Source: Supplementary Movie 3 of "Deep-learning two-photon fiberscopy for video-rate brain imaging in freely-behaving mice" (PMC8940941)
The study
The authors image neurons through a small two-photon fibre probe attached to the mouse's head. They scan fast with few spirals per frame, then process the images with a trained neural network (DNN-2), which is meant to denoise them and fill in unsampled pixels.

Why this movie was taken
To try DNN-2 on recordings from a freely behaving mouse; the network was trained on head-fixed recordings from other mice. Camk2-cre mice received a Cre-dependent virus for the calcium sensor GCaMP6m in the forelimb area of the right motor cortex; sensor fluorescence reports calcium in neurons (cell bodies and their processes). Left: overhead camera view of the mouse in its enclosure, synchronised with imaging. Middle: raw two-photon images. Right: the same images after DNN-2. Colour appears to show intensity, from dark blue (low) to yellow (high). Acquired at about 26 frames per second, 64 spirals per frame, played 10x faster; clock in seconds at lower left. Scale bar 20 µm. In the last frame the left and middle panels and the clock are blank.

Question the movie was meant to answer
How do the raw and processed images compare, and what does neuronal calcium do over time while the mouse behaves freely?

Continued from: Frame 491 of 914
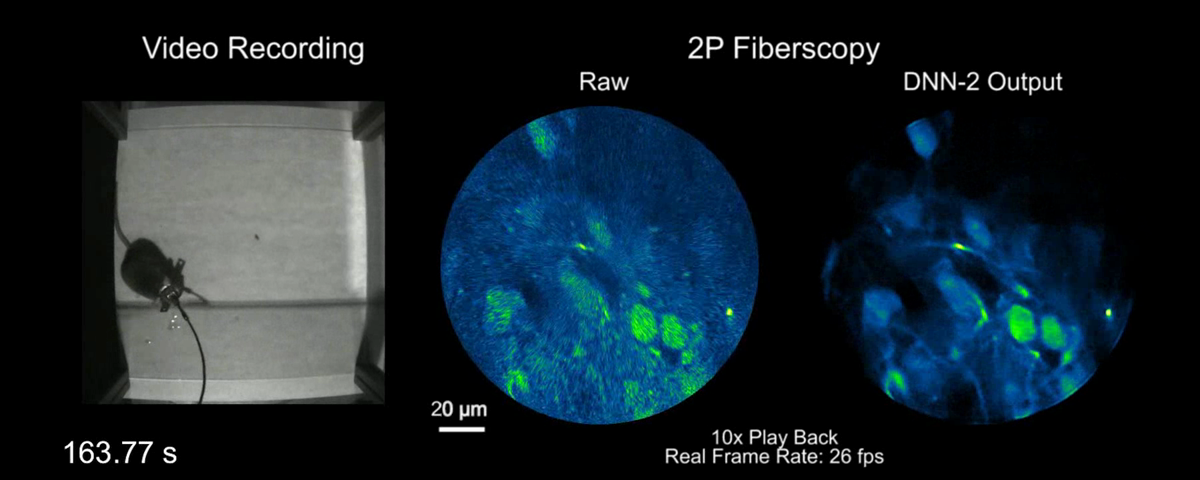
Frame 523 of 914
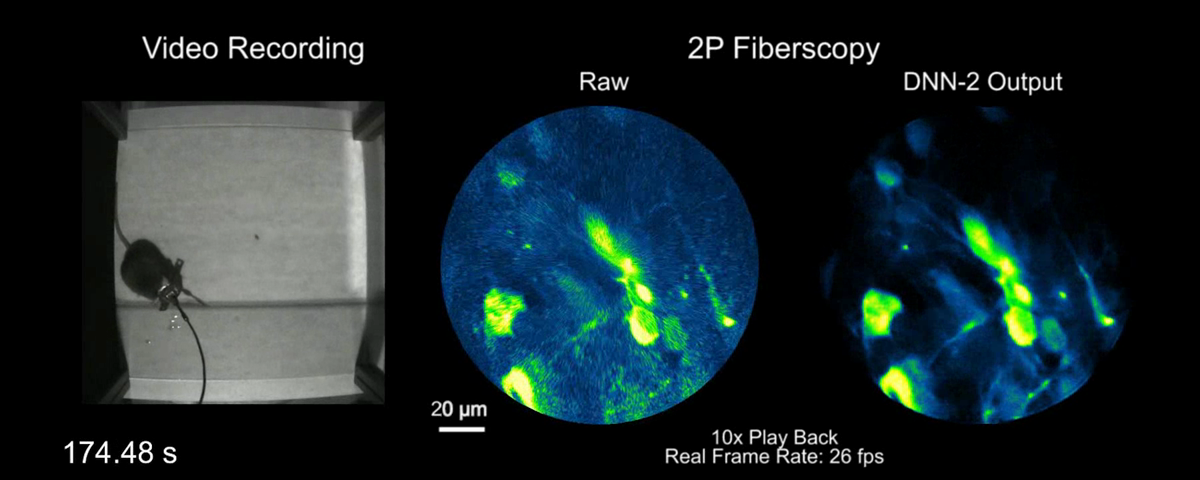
Several neurons fire while the mouse stays almost motionless by the wall, so this patch does not need locomotion to become strongly active. The lower-margin soma steps up at 165.1 s, as the upper central soma flashes, and the large side-edge soma follows by 165.8 s. The lower-margin cell then dims a little and the side-edge cell a lot, before both step up again at 173.8 and 174.5 s. Two near-synchronous bursts suggest shared input.

Calcium also builds through a connected-looking chain. By 169.1 s a process running past the upper central soma is lit as far as a compact structure above the oval pair. By 171.2 s the nearer oval soma is intensely bright around its rim while its partner hardly changes, and by 171.8 s the upper central soma brightens again. The raw images agree. The rim probably reflects calcium in cytoplasm around a dimmer nucleus, so this oval cell is not simply a steady focus marker, as I had treated it. An overlapping process or cell could contribute, and contact need not mean synaptic connection.

A long process at the far edge and a branch below the lower central soma also light up, consistent with wider shared input.

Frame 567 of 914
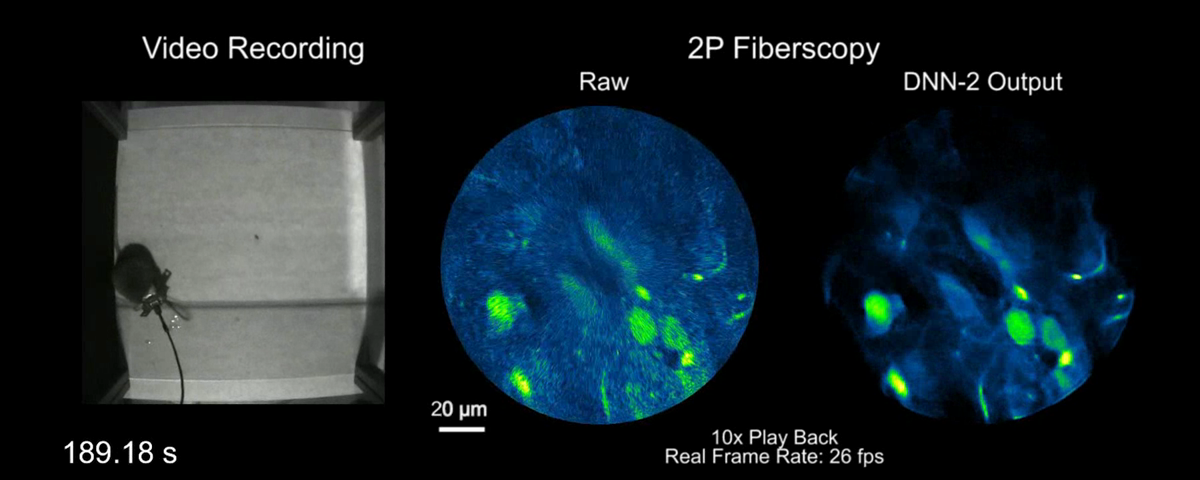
The ensemble recruited at rest winds down slowly, while activity passes to other compartments. The branch below the lower central soma is almost gone by 176.5 s and the far-edge process by 179.2 s, whereas the upper central and side-edge somata fade over more than ten seconds, so their spiking probably tapers. The compact structure above the oval pair stays bright as the adjoining process dims, suggesting that the apparent chain includes separate cells or compartments.

By 179.2 s, as the mouse swings its head into the arena, the irregular structure beside the oval pair lights up with the second oval soma, in raw images too. It subsides only slowly after the head returns, so any link to the swing is just a coincidence in time.

The first oval soma loses its bright rim and becomes evenly lit, perhaps because sensor also fills its nucleus.

From 184.5 s the mouse barely moves against the wall, yet different thin processes light up in succession, favouring local dendritic or axonal events, though slight focus drift remains possible.

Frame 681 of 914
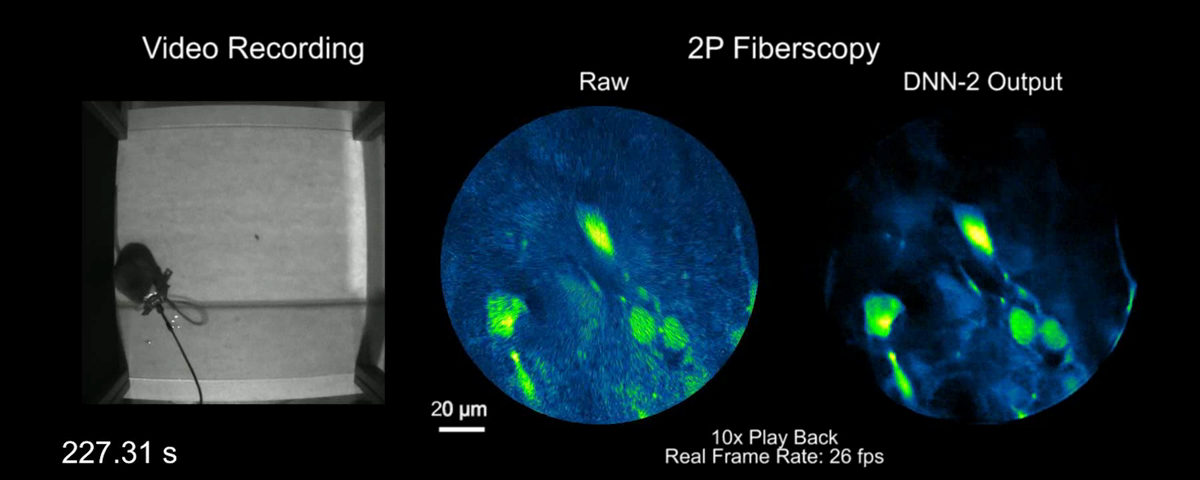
Activity almost dies away, then returns cell by cell while the mouse stays nearly motionless against the wall. Thin segments flare around the central somata near 192 to 195 s and are gone by 202 s, as the side-edge and lower-margin cells fade, leaving mainly the oval pair lit.

At 202.6 s the first oval soma fires on its own, its rim briefly brighter than its centre, and by about 206 s a branch below it, probably its dendrite, is lit. The lower central soma follows by 207.9 s, suggesting a separate spike burst. It then dims as the upper central soma fires briefly at 211.9 s and again at 217.3 s, staying bright through 227.3 s apart from a dip near 223 s, as expected of repeated bursts. The two central cells were active together near 136 s, so they do not form a fixed ensemble.

At 225.3 s the large side-edge soma fires. A slender process lying over the lower-margin cell, lit near 217 s, brightens again at 226 s and points toward the side-edge soma, while the lower-margin soma itself stays dim. Since it lit at 217 s without the side-edge cell firing, it may be a passing fibre and not that cell's dendrite. The raw images agree, and the steady position of the oval pair argues against large sideways drift. Small paw movements would be hidden from overhead.

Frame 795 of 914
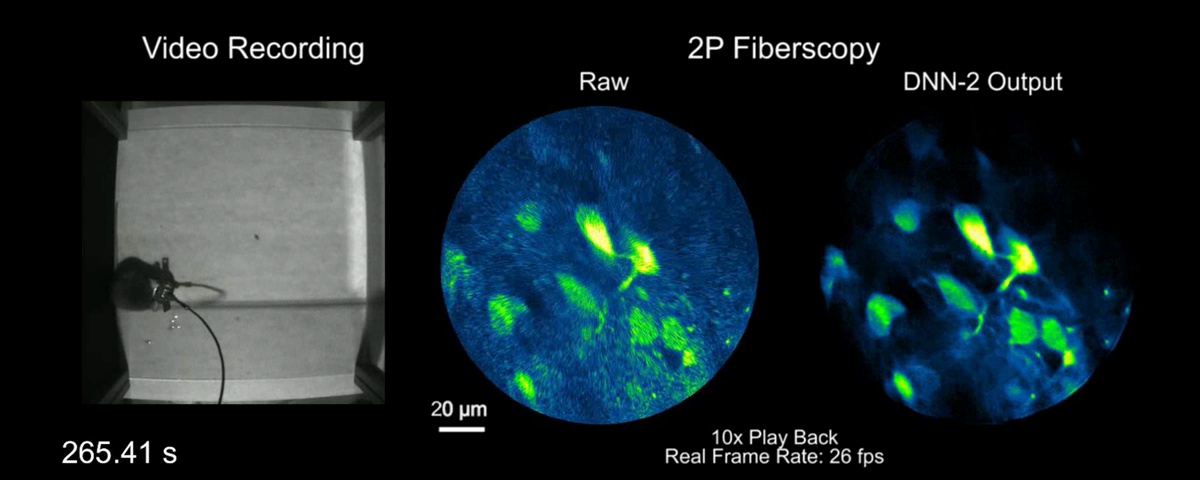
The patch engages more cells, ebbs, then recruits its broadest set in a while around a small reorientation at the wall. At 228.0 s the lower-margin soma and its large neighbour fire together, nearly three seconds after the side-edge cell, and the soma below the upper-margin cell follows by 229.3 s, all with the mouse still. As these fade, the irregular structure lights at 234.7 s and the first oval soma at 241.3 s, again rim first, so the patch thins out without falling silent.

The irregular structure steps up again by 246.7 s, as the mouse starts to turn its head toward the arena. The side-edge soma follows at 249.4 s, the lower-margin and upper-margin somata at 251.4 s, the lower central soma at 253.4 s, the upper central at 256.7 s and the one below the upper-margin cell by 259.4 s. Turn-related drive or feedback is plausible for the first of these, but the later ones fire with the mouse almost still, so activity outlasts the movement. By 264.8 s a previously faint soma beside the upper central cell blazes with its dendrites as the upper central cell fires again, probably from a spike burst and not refocusing.

The side-edge and lower-margin cells fire two to three seconds apart each time, so they are probably separate neurons, and any input they share is loose here. Raw images agree.

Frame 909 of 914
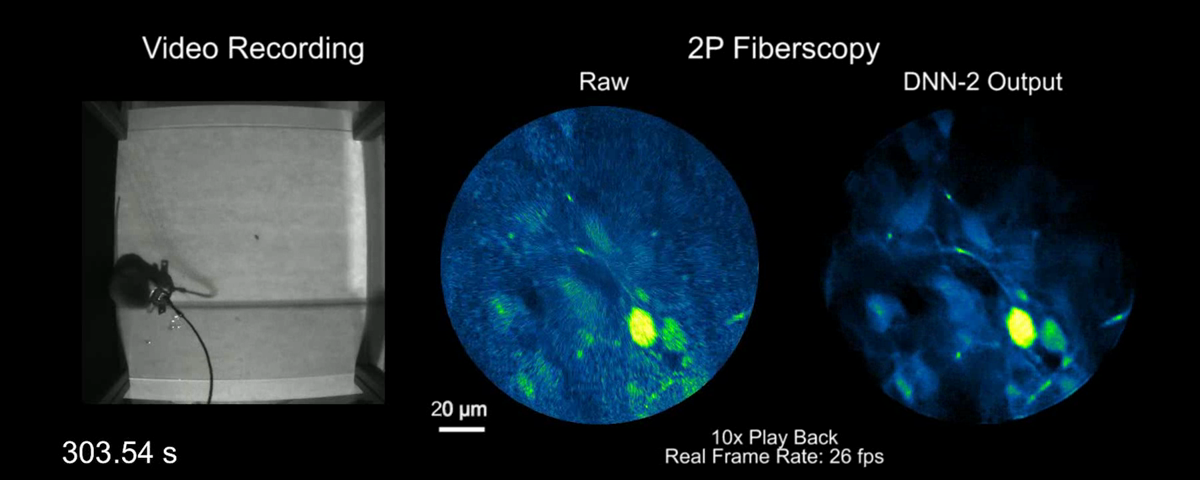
Activity narrows from a broad ensemble to one dominant neuron while the mouse stays almost still against the wall. The soma that blazed beside the upper central cell loses its bright dendrites by 271.4 s and is faint by 278.1 s, as expected when a burst ends; the upper central soma dims over the same period, then fires weakly again at 278.1 s.

At that moment the first oval soma has a bright rim, with a thin process arching toward it. Its interior fills by 279.5 s; the soma dims slightly until 287.5 s, steps up again at 288.1 s and stays intensely lit through 303.5 s, while its partner changes little. The rim has led the centre by about a second in this cell's earlier bursts too, so calcium probably rises first in cytoplasm and later in a sensor-containing nucleus. The second step shows renewed spiking, but a sensor-filled nucleus could also prolong the signal: in other work GCaMP6 nuclear-filled cells have slower decay (PMC4846379).

The side-edge soma flares at 280 s without the lower-margin cell, and the lower-margin cell's large neighbour flares at 296.2 s without either, so any input these cells share does not always recruit them all. Raw images agree.

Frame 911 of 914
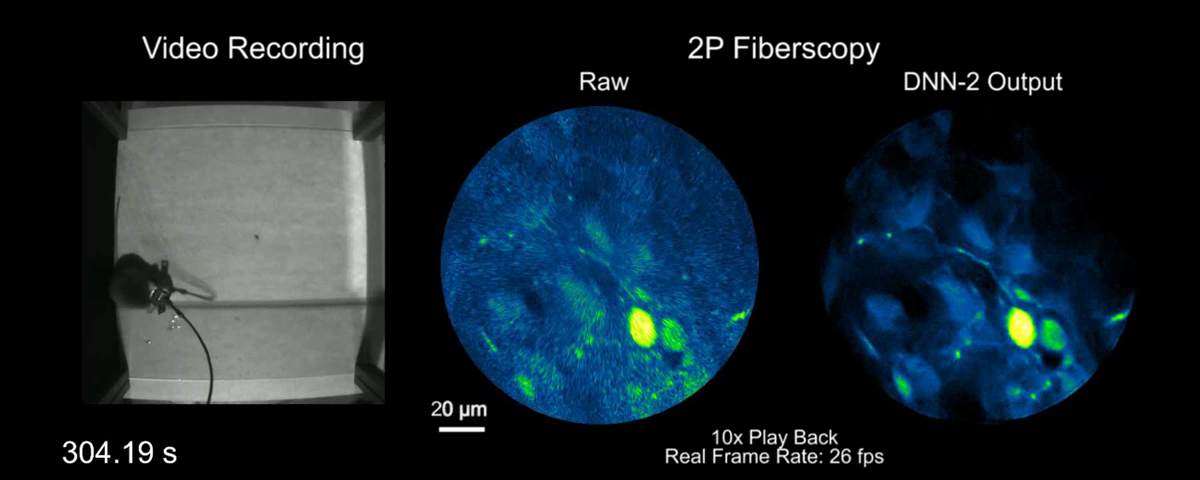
The patch remains dominated by the first oval neuron, whose soma stays fully lit over this 0.65 s with its partner little changed, consistent with continued firing or slow clearance of a calcium load. The mouse stays still against the wall, so no movement explains the signal.

Around this pair, thin processes turn over quickly. The bright segment on the fibre arching toward the oval cell weakens and spreads into a longer, dimmer stretch, a spot above it fades, and beads appear beside the lower central soma. Local calcium clearing and entry in dendrites or axons could be this fast. But two dim somata also emerge, one near the upper central cell and one toward the upper margin, while the cell near the side edge loses its brighter centre. Such mixed, faint gains and losses fit a small axial focus shift better than coordinated spiking. The oval pair's fixed position excludes only sideways drift, so I relied on it too heavily earlier as evidence against defocus.

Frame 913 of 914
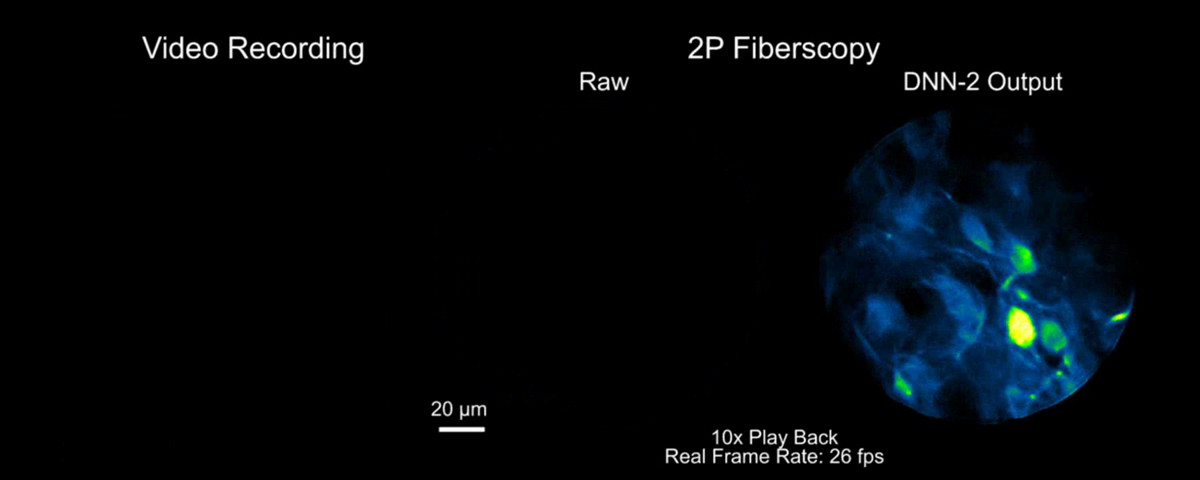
A neuron beside the upper central cell appears to become active while the first oval soma keeps its calcium load. This neighbour, dim at 304.19 s, is now clearly bright, and a short process and a compact structure link its position to the oval pair, suggesting a spike burst that also loads a dendrite or a fibre passing close by. It is probably one of the dim somata I attributed to defocus in the last note, so that emergence may instead have been the start of its firing.

The fibre arching toward the oval cell has faded, as have the beads beside the lower central soma, fitting quick clearance in thin processes. However, that soma now looks like a crescent beside a dark gap, so a focus change probably contributes. The raw image, mouse and clock have all gone, so this recruitment cannot be verified, timed or related to behaviour.

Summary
GCaMP6m reports calcium in neurons of the right forelimb motor cortex, probably mostly pyramidal cells, where spikes and dendritic inputs admit calcium that is then cleared. Over about 304 s, activity passed between changing subsets of cells. The upper central soma was bright at 0 s, faded by about 9 s, and fired again at about 55, 82, 134, 172, 217 to 237, 257 and 265 s. Upper-margin cells lit up at 61 to 64 s, and one returned around a head turn at 138 s, then again at 148 s. Several neurons were recruited near 132 to 138 s, and one after another from 247 to 265 s. Others fired strongly while the mouse was nearly still, near 165 to 175 s and 202 to 229 s. Somata typically brightened in about 0.7 to 1.4 s and faded over several seconds or more; fresh steps show that some fired again, but smooth fading alone cannot separate tapering firing from slow clearance. Thin processes usually lit for seconds. The first oval soma dominated from about 278 s to the end. A field-wide dimming at 149 to 156 s was probably a focus shift, and smaller ones may explain some faint changes.

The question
The movie answers it partly. Raw and processed images show the same main somata and brightest processes, and the displayed brightness of sixteen cell-sized structures rises and falls together in the two (correlation 0.95 or more). DNN-2 gives smoother somata, a less grainy background and clearer thin processes. Its faintest fibres cannot always be confirmed in the raw image, and without densely sampled ground truth its accuracy remains untested. Frame 913 allows no comparison. Neuronal calcium rises and falls in shifting subsets during movement and near-stillness, with no consistent coupling to turning or walking. Overhead video cannot exclude hidden paw movements, so a forelimb role remains open.

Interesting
1. During near-stillness the side-edge and lower-margin somata fired within 0.7 s of each other at 165 and again at 174 s, but two to three seconds apart at 225 to 228 and 249 to 251 s, and the side-edge cell fired alone at 280 s. Shared input engaged only in some states could explain this. Confidence is low to moderate; test with correlation of extracted traces, paw tracking and muscle recordings.

2. The first oval soma showed a bright rim for about a second before filling evenly in four bursts (171, 203, 241 and 278 s), in raw images too, and after the last it stayed bright to the end. Calcium may have reached a nucleus containing sensor, possibly a sign of overexpression; nuclear-filled GCaMP6 cells decay more slowly in other work (PMC4846379). Confidence is moderate for the delay and low for the cause, since an overlapping process or focus could mimic it; test with a nucleus-excluded sensor, a nuclear marker and post-mortem histology.

3. Near 134 to 136 s, processes below the lower central soma lit before the soma did, and scattered segments flared together near 111 s while somata held steady. A similar flare near 154 s came while resting somata were dimmed, so focus may explain that one. Dendritic input may precede somatic spiking. Confidence is low, because fibres overlap and focus can shift; test with sparse labelling, fast volumetric imaging and a calcium-independent reference dye.

